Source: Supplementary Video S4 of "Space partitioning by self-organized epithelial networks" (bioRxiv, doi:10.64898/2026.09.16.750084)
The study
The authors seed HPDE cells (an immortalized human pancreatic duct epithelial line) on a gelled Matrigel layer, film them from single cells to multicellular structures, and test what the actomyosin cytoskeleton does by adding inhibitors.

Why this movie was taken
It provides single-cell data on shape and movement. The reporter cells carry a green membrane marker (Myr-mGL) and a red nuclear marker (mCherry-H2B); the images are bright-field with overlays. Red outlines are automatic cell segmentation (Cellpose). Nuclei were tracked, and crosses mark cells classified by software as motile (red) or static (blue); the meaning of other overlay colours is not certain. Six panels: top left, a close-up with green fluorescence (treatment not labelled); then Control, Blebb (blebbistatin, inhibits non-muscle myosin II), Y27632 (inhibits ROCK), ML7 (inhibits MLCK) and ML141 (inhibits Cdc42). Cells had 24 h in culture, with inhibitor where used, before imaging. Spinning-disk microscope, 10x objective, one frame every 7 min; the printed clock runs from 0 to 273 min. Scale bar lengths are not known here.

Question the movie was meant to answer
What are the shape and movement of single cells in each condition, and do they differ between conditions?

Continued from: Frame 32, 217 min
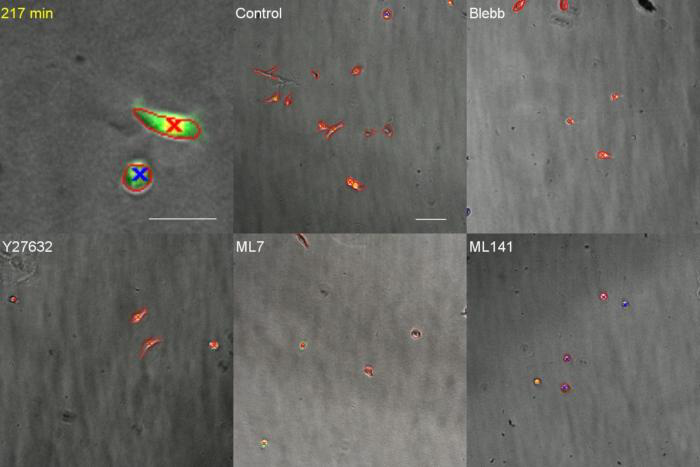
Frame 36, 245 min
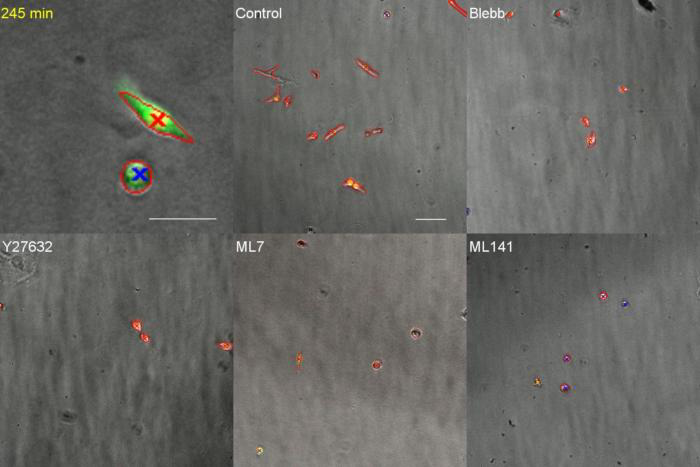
The close-up cell reverses its direction of crawling: its old front tapers to a point by 231 min and is then drawn in, while the former tail advances behind a growing fringe of dim Myr-mGL-labelled membrane and the nucleus follows. Actin assembly has probably shifted to the old rear, settling the contest suspected at 217 min. The round neighbour is not in visible contact, so reversal may not need a collision.

Under Y27632, the converging pair shortens and touches by 231 min, and both cells stay together through 245 min while lengthening slightly. Blebbistatin cells also stretch, round and re-extend: the lower one rounds toward its blunt end by 231 min and elongates crosswise, nearly reaching another approaching cell. Thus rounding can precede a change of axis in blebbistatin too.

In control, the cell that had been round and fixed for the first three hours leaves its partner and is clearly apart by 245 min, so it is now fully motile, while another compact cell advances, then becomes a long spindle. One ML7 cell elongates by 238 min; another travels while round. ML141 cells stay in place, although one looks irregular at 245 min, too briefly to call protrusion.

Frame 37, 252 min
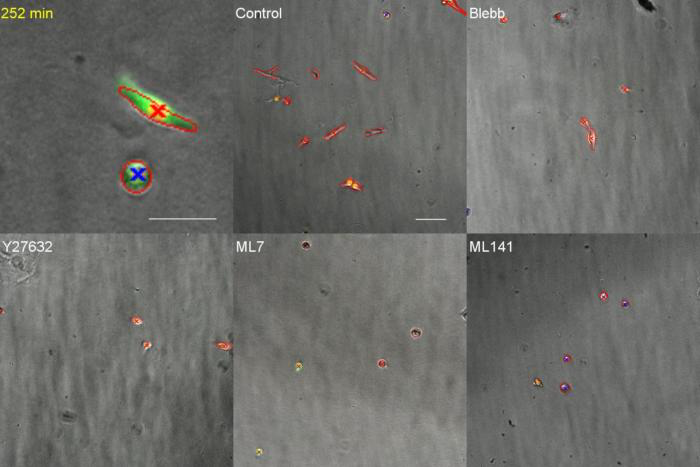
Under Y27632, the touching pair parts within 7 min: both cells lose the points that met, become compact and leave a clear gap, with the upper cell drawn back and the lower one displaced the opposite way. Contact held for three frames, at least 14 min, then failed, so any adhesion was probably weak. The recoil from both sides fits stored tension released when the link let go, although independent retraction remains possible. ROCK inhibition again does not stop rapid shortening.

The close-up cell stops following its long axis and shifts almost broadside, away from its round neighbour. Its nucleus and former front move that way together, bowing the spindle, while Myr-mGL-labelled membrane spreads beyond the outline along the far flank. Probably the protrusive zone is moving from the tip to the side, turning the reversal into a veer.

Two blebbistatin cells now meet end to end in an apparently continuous outline. The elongated ML7 cell rounds nearly in place, and another shifts while round. ML141 cells stay in place, but the one that lost its round shape at 245 min is still irregular, so this is a lasting change; protrusion, blebbing and early death are all possible.

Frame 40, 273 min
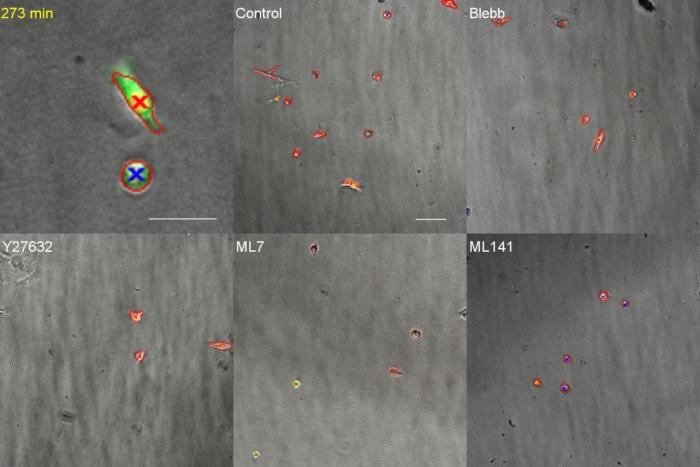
The close-up cell completes its turn by giving up its tail: by 266 min the rear has drawn in and the body has swung onto a steeper axis, while Myr-mGL-labelled membrane again concentrates at the leading tip. The flank protrusion suspected at 252 min was therefore transient. The nucleus advances mostly by 259 min, then almost stalls as a dim rear extension becomes a narrow process, so a second protrusive end may be forming again.

In control, one spindle lengthens until 266 min, then collapses to one end within 7 min; others also shorten, leaving most control cells compact, and the cell that was fixed for the first three hours keeps walking away. The touching blebbistatin cells separate by 266 min, and both parted Y27632 cells respread. ML7 cells move and one becomes irregular, with another fixed. ML141 cells stay in place; one remains irregular until 266 min and is only partly rounded at 273 min, so that change lasted about half an hour without displacement.

Over the whole movie, shape cycling and movement persist in blebbistatin, Y27632 and ML7, though a completed division in blebbistatin suggests only partial myosin II inhibition. The five ML141 cells alone all fail to travel, each ending within about a quarter of a cell diameter of its start. This is consistent with a Cdc42 requirement, but poor adhesion or toxicity remains possible.

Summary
Lone HPDE cells on Matrigel cycle between elongated, pointed and compact forms. Actin-driven protrusion presumably extends a front, adhesions hold it, and rear release with cell tension brings up the body. About half of the control cells were elongated at 0 min and most were compact by 273 min; individual cells stretched or collapsed within 7 min. The Myr-mGL cell contacted its round neighbour by 14 min, left by 42, returned at 91–112, and detached again by 133. Two ends then competed (154–168 min), one won (189), the cell crawled smoothly (203–210), reversed (217–245) and turned (252–273). Some rounding was mitotic instead: a control cell stayed a fixed sphere from 35 to 91 min and was two bodies by 98, and a blebbistatin spindle rounded by 21 min, was constricted at 56 and separated into two by 91. Blebbistatin, Y27632 and ML7 cells kept changing shape and moving, some of them while round. Retraction therefore persists in these drugs, probably through residual contractility or passive recoil. The five ML141 cells stayed almost exactly in place, as expected if Cdc42 is needed to break symmetry, although one became irregular at 245–266 min.

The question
Partly answered. Control, blebbistatin and Y27632 cells switch between spindle, multi-pointed and round forms and move intermittently (compare 0, 49, 126, 203 and 273 min). ML7 cells are more often compact yet still travel: two meet by 105 min and separate by 126. ML141 differs most clearly: each cell ends within about a quarter of a cell diameter of its start, whereas many cells in the other fields end several diameters away. The movie does not establish differences in speed or elongation among the other conditions: each field has few cells and shapes change too fast for single-frame comparison. Drug efficacy is not shown here either; blebbistatin-type drugs can fully suppress furrowing in human cells (PMC5673306), so the completed division suggests partial inhibition. The study's Supplementary Video S5 shows that the treatments do alter populations: blebbistatin and Y27632 cultures are already networked by 24 h, before control, while ML141 cultures build only sparse trees by the end. So ML141 does not kill or immobilise every cell in a culture, though poor adhesion or toxicity could still explain these five. Tracks from many cells are needed.

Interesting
First, the close-up cell repeatedly grows two opposing ends before one takes over (154–189 and 217–245 min). The ends may compete for limited actin regulators or membrane. I am confident of the behaviour in this one cell, but not the mechanism; a Cdc42 activity biosensor and local photoactivation could test it.

Second, cells that meet usually part again (close-up 112–133, ML7 105–126, Y27632 231–252 min), whereas the control daughters born by 98 min stay adjoining to 273. Junctions may be slow to mature, or contact may cause repulsion. Parting is clear, the cause uncertain; E-cadherin imaging, E-cadherin blocking and matched contact-free tracks could test it.

Third, the static state is reversible. A round control cell held one position from 0 to 182 min, was met by a crawling cell from about 126 min, spread by 196 and walked away by 273; a round blebbistatin body fixed until 161 min also moved off by 217. The close-up neighbour never woke despite two contacts. ML141 may therefore prolong an existing static state rather than create one. I hold this with low confidence; viability and adhesion staining, cell-cycle reporters and ML141 washout would help.

